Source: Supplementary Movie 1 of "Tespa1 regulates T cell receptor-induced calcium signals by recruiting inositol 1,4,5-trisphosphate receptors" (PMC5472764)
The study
The authors use Jurkat cells, HEK293 cells and mouse thymocytes to test what Tespa1, a protein expressed in thymocytes, does in TCR-induced calcium signalling and thymocyte development.

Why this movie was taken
It compares living, sorted CD4+CD8+ (double-positive) mouse thymocytes placed on planar lipid bilayers containing anti-CD3, which stimulates the TCR. The opening is a label card giving the layout. Columns, left to right: Tespa1+/+ (wild type), Tespa1-/- (knockout), FFAA (knockout background with a transgene for Tespa1 mutated at F187A/F188A). Top row: Fluo4 (green, brighter when calcium rises). Bottom row: TCR labelled with an Alexa Fluor 647 Fab (red). TIRF microscopy shows only the zone next to the bilayer. The medium is calcium-free, to exclude entry from outside. One image every 8 s, 66 images; the clock (min:s) ends at 08:40. Scale bar 3 µm. The caption also says "CD4+ T cell", so the exact cell description is slightly inconsistent.

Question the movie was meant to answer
How do the calcium signal and the TCR label at the contact surface behave over time in each of the three genotypes?

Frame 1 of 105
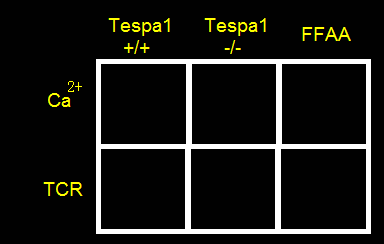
Double-positive thymocytes read ligand through the TCR and turn that contact into a calcium signal, which helps decide whether they survive and mature. In T cells generally, anti-CD3 engagement lets Lck phosphorylate the CD3 and zeta chains, ZAP-70 is recruited, and the LAT complex activates PLC-γ1. The IP3 this produces opens IP3 receptors in the endoplasmic reticulum, and emptying of the store then opens Orai channels in the plasma membrane. With no calcium in the medium, that last step cannot supply calcium, so a Fluo4 rise here should come mainly from internal stores, and a limited store would be expected to give a transient signal.

Tespa1 is known from other work to associate with IP3 receptors. The paired phenylalanines changed in FFAA probably contribute to that association, so the mutant tests whether this function is needed when Tespa1 protein is present. The TCR label provides a parallel check: if receptors gather at the bilayer in all three genotypes but Fluo4 differs, the defect probably lies downstream of receptor engagement. TIRF reports calcium only in the thin layer of cytoplasm beside the contact.

No cell is shown yet: all six panels of this label card are empty, so they give no resting calcium level or receptor distribution.

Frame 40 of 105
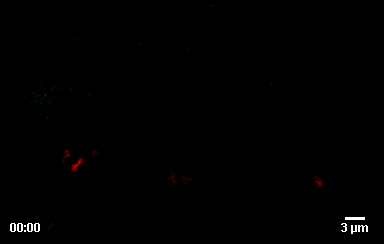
Thymocytes of all three genotypes are at the earliest stage of contact with the anti-CD3 bilayer at 00:00, and calcium near the contact is still close to its floor. Wild-type cells show a few separate TCR patches about a micrometre or two across, the knockout cell a fainter, looser patch, and the FFAA cell one small compact spot. Such small footprints probably mark membrane projections that touch first, bringing receptors into the TIRF zone; signal-driven clustering cannot yet be inferred.

Fluo4 is nearly absent over the knockout and FFAA contacts. In the wild-type panel, one cell gives a weak speckled signal, apparently matching a faint TCR footprint rather than the brightest patches, where Fluo4 is scarcely detectable. This could be resting calcium, more dye-filled cytoplasm close to the bilayer, or the very start of store release. Receptors are thus present at the surface without Tespa1, but this single time point does not yet separate the genotypes' calcium responses.

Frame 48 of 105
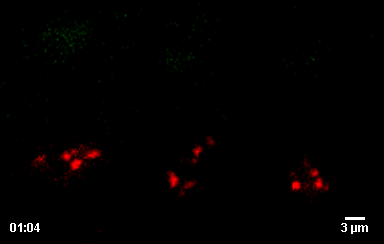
Thymocytes of all three genotypes are engaging the bilayer and gathering TCR into microclusters, so this early step does not visibly require Tespa1. Wild-type patches brighten by 00:24, and weaker receptor label fills in around them from 00:56. Knockout contacts stay faint until new patches appear and strengthen from 00:32, while the FFAA cell goes from one spot to several. Receptors are probably trapped on anti-CD3 as projections land and the membrane flattens between them.

Calcium near the contact begins to rise at almost the same time in wild type and knockout: a few Fluo4 speckles gather over the knockout clusters by 00:40, and the main wild-type cell brightens from 00:48. By 01:04 wild type is more than twice as bright and its Fluo4 covers the whole footprint rather than just the clusters, as expected if calcium diffuses after store release. FFAA shows only a few speckles, and only at 01:04. Some increase may simply be more cytoplasm entering the TIRF zone.

The first wild-type signal, probably from a neighbouring cell, vanished by 00:56 along with its faint TCR footprint, so it was not the onset of sustained release.

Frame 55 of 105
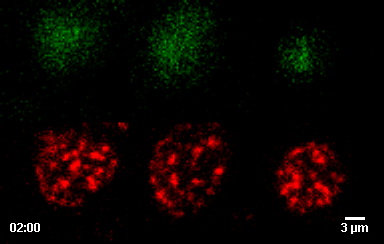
Thymocytes of all three genotypes spread from scattered touch points into broad, rounded contacts about 10-12 µm across, probably through TCR-triggered actin polymerisation at the cell edge. They spread almost in step: TCR covers roughly 30 square micrometres in each cell at 01:20 and 80-95 by 01:52, although the knockout's clusters are scattered over a wider outline early on. New TCR microclusters form in the freshly added membrane while older ones persist, so clustering and spreading proceed without Tespa1 or its paired phenylalanines.

Fluo4 climbs alongside spreading in every genotype. The knockout, weaker at 01:04, draws level at 01:20, is about one and a half times as bright as wild type at 01:28-01:44 and still slightly ahead at 02:00. Tespa1 is therefore not strictly required for the initial rise in this cell. FFAA starts later and stays smaller, though it brightens centrally by 02:00. Fluo4 forms a diffuse, centre-weighted haze rather than tracing the clusters, consistent with released calcium spreading through cytoplasm. Flattening also brings more dye into the TIRF zone, and dye loading may differ, so brightness alone cannot yet rank store release.

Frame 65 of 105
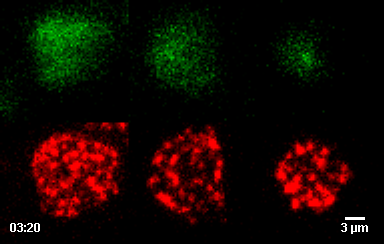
Calcium near the contact now begins to diverge: the wild-type cell overtakes the knockout and ends at about twice its 02:00 brightness, while the mutants gain less. Wild-type Fluo4 climbs until about 02:32, holds roughly level, then steps up at 03:20. The knockout does not decline yet: it fluctuates and is about a fifth brighter over its contact at 03:20 than at 02:00. FFAA calcium stays confined to the middle of its contact, but that small core flares to a peak at 03:04, when it is briefly brighter locally than the wild-type cell. Both mutants can therefore still release calcium. Wild type gaining ground would fit stronger coupling of PLC-γ1 to IP3 receptors, since Tespa1 is reported to bind both (PMC5960706), although faster calcium clearance or smaller stores in the mutants could look the same.

All three cells hold their TCR clusters and add receptor to them. The wild-type contact fills in most densely and is still widening, so closer membrane apposition may contribute to its Fluo4 gain. The FFAA cell argues against poor receptor engagement as the whole explanation, because its clusters are bright yet Fluo4 covers only the middle of its footprint. Clusters mostly stay in place, with no clear gathering at the centre, while the knockout carries more receptor near its rim than in its interior.

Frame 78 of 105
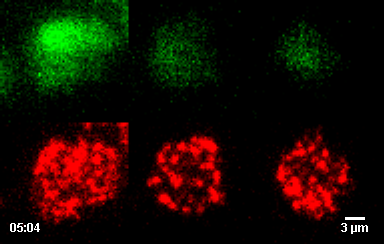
The wild-type thymocyte enters a second, steeper phase of calcium signalling that neither mutant sustains. Its Fluo4 roughly plateaus until about 03:44, then climbs in steps from 03:52 and about doubles by 05:04, first as a band along one side of the contact and then as a bright core there. Because calcium diffuses quickly, this lasting asymmetry probably reflects ER or dye-rich cytoplasm lying there, closer apposition, or continuing local release. A rise this late suggests renewed IP3-driven release rather than one quick emptying of the store.

The knockout's Fluo4 slips from its highest level at 03:28 by 03:44 and then hovers somewhat below it, as expected if store release no longer outpaces clearance. FFAA makes a transient attempt: its core brightens and widens from 03:52, peaks at 04:48 with the middle brighter than anywhere in the knockout, and falls back by 05:04.

Receptor loss does not explain the knockout's weak calcium: its contact shrinks modestly while its TCR clusters brighten and merge into larger patches, many near the rim, and FFAA keeps its clusters. Wild-type clusters also become denser and partly merge. Neighbouring wild-type cells brighten too, one gradually from 03:28 and another abruptly at 04:48-04:56, most simply read as responses of their own.

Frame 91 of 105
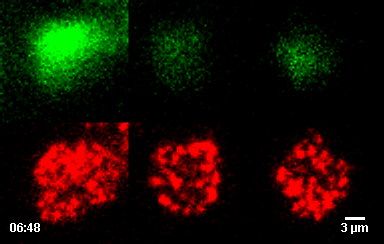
The wild-type thymocyte keeps a high calcium signal, which fluctuates around a level that creeps up only slightly. Its Fluo4 dips at 05:36 and 06:00, is high at 06:16 and 06:48, and dips between at 06:32, always concentrated over the same side of the contact, where TCR label is also densest. Repeated IP3 receptor opening with store refilling could produce such swings, but they jump from one image to the next, a neighbouring wild-type cell partly dips in step, and the knockout flickers by a similar proportion. They are therefore weak evidence for oscillations. TCR detail stays equally crisp at the highs and lows, so focus does not obviously explain them. The part of the contact away from the bright core also brightens by 06:48, so elevated calcium is reaching more of the cell's base.

The neighbour that brightened abruptly earlier fades from 05:36 to below half its brightness, so a wild-type signal is not always sustained. Knockout Fluo4 holds low. FFAA dims until about 06:16, then recovers to match the knockout in total signal from a smaller area, still far below wild type.

All three cells retain largely stationary TCR clusters, with the knockout's concentrated toward its rim and no central gathering. The gap in calcium therefore persists despite sustained receptor engagement.

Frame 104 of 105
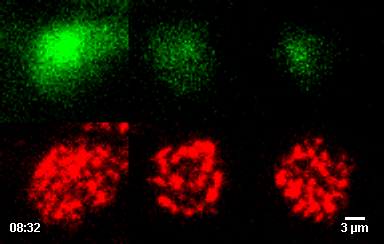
The wild-type thymocyte sustains its high calcium level to 08:32 while both mutants stay far below it. After a dip at 07:04 its Fluo4 climbs back, equals its earlier maximum at 07:52 and then fluctuates just below that. The bright core shifts one to two micrometres toward the middle of the contact, and the rest of the contact stays bright, so the signal is less one-sided than before. Without outside calcium, such persistence probably needs continued IP3 receptor opening plus ER reuptake. It is nevertheless surprising: anti-CD3-stimulated Jurkat cells without outside calcium show only smaller, short-lived oscillations (PMC10641176). Closer apposition, more dye in the TIRF zone or some residual entry could therefore contribute.

The knockout signal edges up, and a small brighter patch appears off-centre at 08:08 and is still there at 08:32, so its stores are probably not exhausted. FFAA fluctuates and ends in a small central patch, so its earlier slight lead was not stable.

TCR clusters persist in all three, joining into an incomplete rim in the knockout, which also gains some label inside, but staying scattered in FFAA. The two mutants carry similar average TCR label and similar weak calcium, while wild type has the most of both. A defect downstream of engagement still fits, because the mutants keep gaining receptor without a matching calcium rise, but stronger wild-type engagement or apposition is not excluded.

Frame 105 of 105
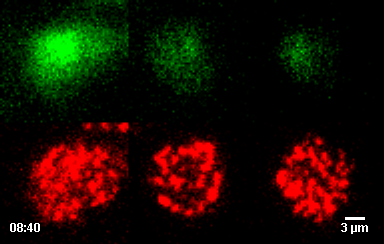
No genotype changes its state over these last 8 seconds. The wild-type thymocyte still holds high calcium in a compact core on one side of its contact, and the knockout and FFAA cells stay low, the knockout still with its small brighter patch. The small differences in Fluo4 are no larger than the usual flicker between frames. TCR clusters keep their places in all three cells: dense across the wild-type contact, rim-weighted in the knockout and scattered in FFAA.

The wild-type signal therefore shows no clear sign of running out by 08:40, which fits continuing store release balanced by reuptake. The mutants began a response, and FFAA flared more than once, but neither built it up to a sustained high level, so Tespa1, and probably its paired phenylalanines, seems to matter mainly after receptors have clustered. The wild-type contact is also the most densely filled with TCR, so stronger engagement or closer apposition could still contribute.

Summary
Double-positive thymocytes convert TCR engagement into calcium release. In T cells generally, PLC-γ1 makes IP3, which opens IP3 receptors in the ER; Tespa1 is reported to bind both proteins (PMC5960706). The calcium-free medium should leave internal stores as the main source.

At 00:00 the cells touched the anti-CD3 bilayer at small TCR patches, with Fluo4 near its floor. Calcium began to rise at about 00:40-00:48 in knockout and wild type, and from 01:04 in FFAA. Between about 01:04 and 02:00 all three cells spread in step into broad contacts. Knockout Fluo4 led wild type from 01:28 to about 02:00, was highest around 03:20-03:28, then slipped and stayed low, edging up near the end. FFAA stayed small, with brief central flares at 03:04 and 04:48.

Wild-type calcium overtook the knockout after about 02:08, plateaued until 03:44, climbed steeply from 03:52 to about 05:10, and stayed high and fluctuating to 08:40. TCR clusters persisted in every genotype. Tespa1 therefore probably helps sustain and amplify store release, more than start it.

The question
The movie answers this partly. As a description of the displayed cells it is clear: calcium rises and stays high in wild type, rises modestly and then stays low in the knockout, and stays low with transient flares in FFAA, while all three accumulate and retain TCR clusters. Frame 48 shows early clustering, frame 65 the start of divergence, frame 78 the steep wild-type rise, and frames 91 and 105 the lasting gap.

It does not establish the cause. There is essentially one main cell per genotype, Fluo4 is uncalibrated, the brightest wild-type core reaches the top of the display range from about 04:40, so its maximum is understated, and dye loading and membrane apposition may differ. Wild type also has the densest TCR contact, so equal engagement is not proven. No cell expressing a wild-type Tespa1 transgene in the knockout background is shown, nor is FFAA protein level.

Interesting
First, wild-type calcium has a late second rise, from 03:52, and stays high without outside calcium. Anti-CD3-stimulated Jurkat cells without outside calcium show only smaller, short-lived oscillations (PMC10641176), so this persistence is unexpected. Continued IP3 receptor opening with ER reuptake, closer apposition or residual entry could explain it. I am confident of the late rise; the later swings are not clearly oscillations, because the knockout flickers by a similar proportion. Ratiometric calcium imaging with an ER calcium sensor, plus IP3 receptor, SERCA or Orai inhibition, would test it.

Second, the wild-type signal is concentrated over one side of the contact from about 03:52, and its core shifts toward the middle by 08:32. It lies over the side with most TCR without matching individual clusters. ER or mitochondria may lie there, or that cytoplasm may simply sit closer to the bilayer. The asymmetry is clear in this cell; its cause is uncertain. Co-imaging ER, IP3 receptors and an inert cytoplasmic dye would separate these.

Third, TCR clusters show no measurable inward movement, and the knockout's lie mainly near the rim of a contact that shrinks modestly after about 03:20 while the wild-type and FFAA contacts widen. Ligand mobility or weak actin flow could explain the first: immobilising the adhesion ligand ICAM1 stops actin flow and keeps TCR microclusters peripheral in other T cells (PMC12993941). Altered adhesion or cell variation could explain the second. Confidence in a genotype effect is low. Bilayer FRAP, actin imaging and radial TCR profiles across many cells would test both.

